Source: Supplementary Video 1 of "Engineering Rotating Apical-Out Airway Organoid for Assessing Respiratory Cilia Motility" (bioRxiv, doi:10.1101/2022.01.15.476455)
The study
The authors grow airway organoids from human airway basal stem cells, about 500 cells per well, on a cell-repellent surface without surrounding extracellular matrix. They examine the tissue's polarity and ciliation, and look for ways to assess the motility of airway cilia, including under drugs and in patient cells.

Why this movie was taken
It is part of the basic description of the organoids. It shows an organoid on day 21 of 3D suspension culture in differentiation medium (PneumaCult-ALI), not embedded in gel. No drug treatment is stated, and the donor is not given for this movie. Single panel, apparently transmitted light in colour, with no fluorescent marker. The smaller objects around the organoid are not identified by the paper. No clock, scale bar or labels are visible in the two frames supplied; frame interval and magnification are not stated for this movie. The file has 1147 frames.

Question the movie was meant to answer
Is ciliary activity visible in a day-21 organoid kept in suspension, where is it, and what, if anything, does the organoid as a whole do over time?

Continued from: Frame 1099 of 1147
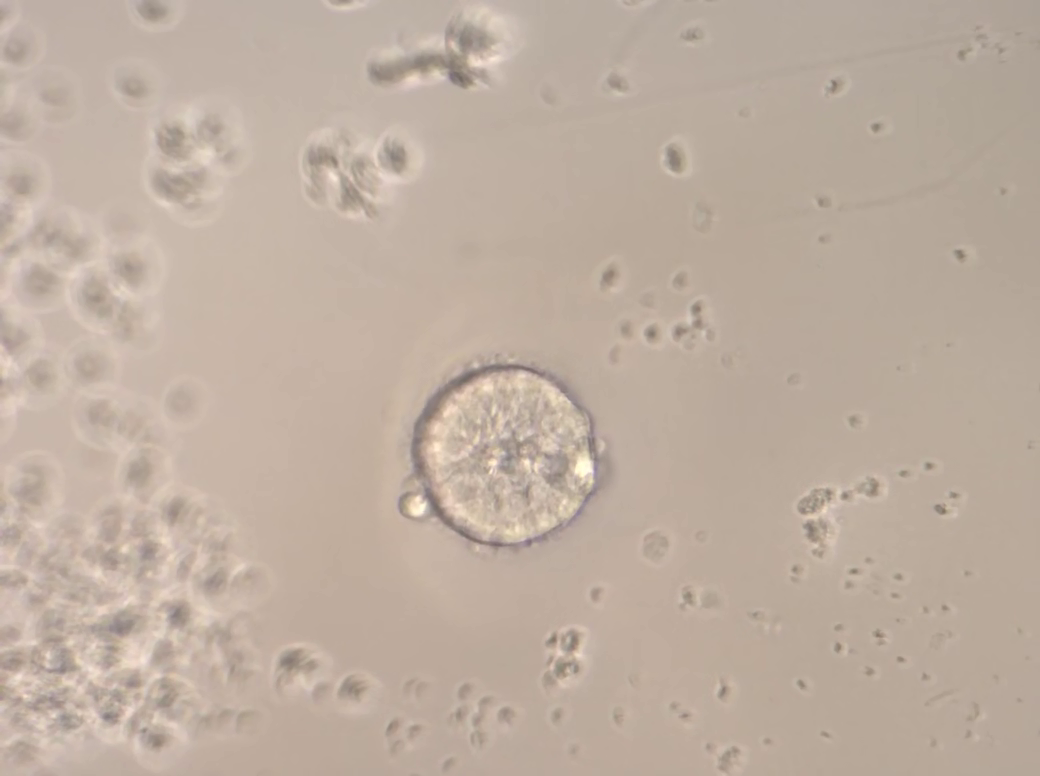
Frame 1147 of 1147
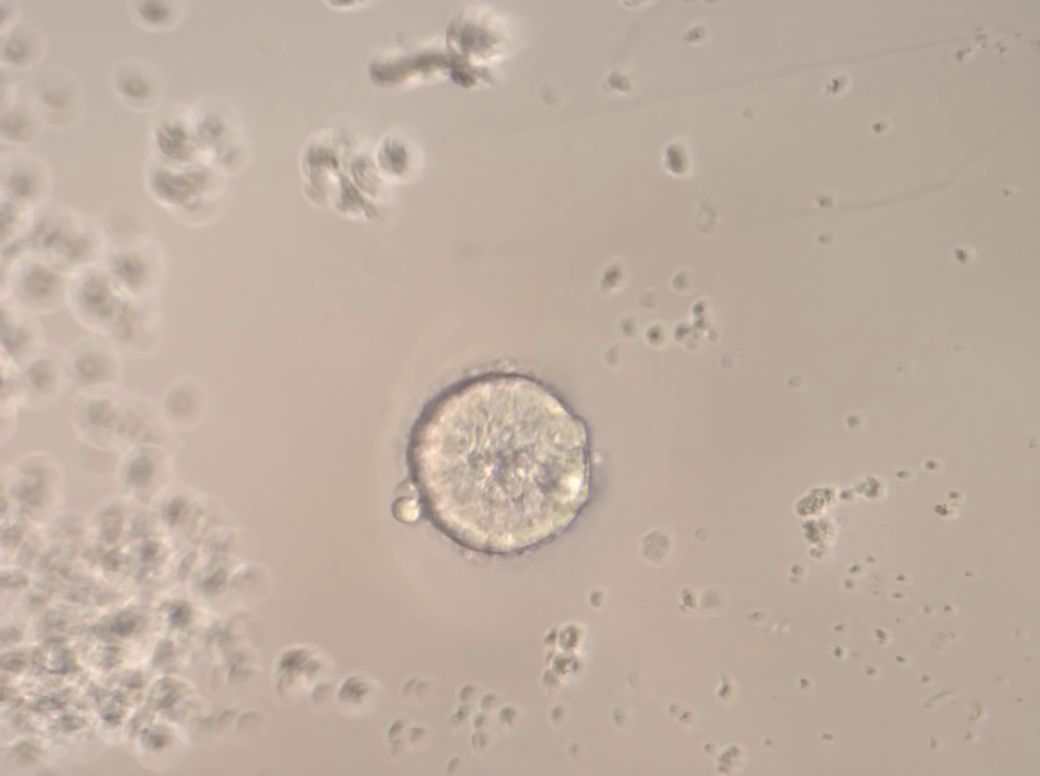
The organoid nearly stalls but still creeps and turns, and its fringe still flickers, so its cilia are probably pushing against each other in near balance rather than stopped. It edges toward the crowded loose cells by only about a twentieth of its diameter. The bright patch slips several degrees clockwise and the opposite knob only a few, while a second small body emerges beside the knob and a shoulder sharpens above the flattened flank. These unequal changes suggest slow out-of-plane rolling with a little spin.

With the tissue almost in place, patches of the outer margin change from frame to frame well beyond the quiet stretches between them. That movement sits outside the epithelium, where exposed cilia would beat, though it is seen as shimmer and single strokes and their rate are not resolved.

Surrounding cells hardly move and none visibly blocks the tissue, so this interval adds no evidence of pumping; weaker beating or hidden floor drag could also explain the slowdown. Over the movie, repeated stalls, recoveries and reversals of a rounded, cohesive epithelium best fit uneven outward-facing cilia whose net thrust and torque vary.

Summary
Human airway basal stem cells, cultured without gel for 21 days, formed a cohesive, nearly spherical organoid that appears to swim. Cilia on an outward-facing apical surface, bent by dynein, would push directly on the medium; uneven beating around the sphere would leave net thrust and torque. The organoid glided away from the crowded cells and turned toward a chain of cells (frames 1–142), reversed (by 244–259), veered (298) and reversed again (by 436). It then glided with little turning (436–589), resumed a slow roll (589–640), bent toward a flank cell (676), backed off (739), and rolled almost on the spot before escaping (784–853). A curving glide (853–901) faltered (955), reversed and slowed (1099), and nearly stalled (1147). Its path was about four diameters, yet it ended less than half a diameter from its start. It stayed round, with no evident shape change that would support crawling. Only frame numbers are given because the movie has no clock.

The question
The movie largely answers this. The organoid travels, rolls, stalls and changes direction: compare frames 1, 259, 640, 853 and 1147, where its attached bodies also change position. Ciliary activity is visible as shimmer rather than as strokes. While the organoid holds its orientation (463–615) or nearly stops (1095–1147), the fine fringe outside its margin flickers in patches while other stretches stay quiet. From 463 to 615 the patches keep their places on the tissue, strongest on the trailing flank. This places the probable cilia on the outer surface. Repeated reversals, gliding without turning (532–589) and inflow of particles ahead of the tissue (640–676) also fit ciliary propulsion better than uniform flow. In the study's companion movies, gel-held organoids stop turning after the dynein inhibitor EHNA or with a ciliopathy mutation, which supports cilia as the motor. This movie cannot measure beat frequency, show patches on the surfaces facing the viewer and the floor, or exclude some contribution from convection or floor contact.

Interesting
Thrust and torque come apart: the organoid glides almost without turning (436–589), yet rolls almost in place (784–853). Ciliated patches may differ in strength or beat direction, or floor contact may vary. I am moderately confident. Other airway spheroids with external cilia also move in straight, curved or circular paths and can switch between them, and path type correlates with how the cilia are distributed [PMC10811512]. High-speed imaging of beating, followed by cilia and basal-body staining of the same organoid, could test this here.

Many loose bodies drift the same way by roughly a tenth to a quarter of a diameter over the whole movie, while one nearby cluster stays put. This qualifies my interval-by-interval "still" neighbours: slow convection probably adds to local ciliary flow, but is too small and one-directional to explain the reversals. I am fairly confident of the drift, less of its cause. Tracer beads with and without an organoid, or with cilia arrested, would separate them.

Rounded bodies, often paired, stay attached throughout the rolling. They could be extruding cells, blebs or mucus-bound debris; I am unsure which. Membrane, junction, mucin and cell-death markers would distinguish these.

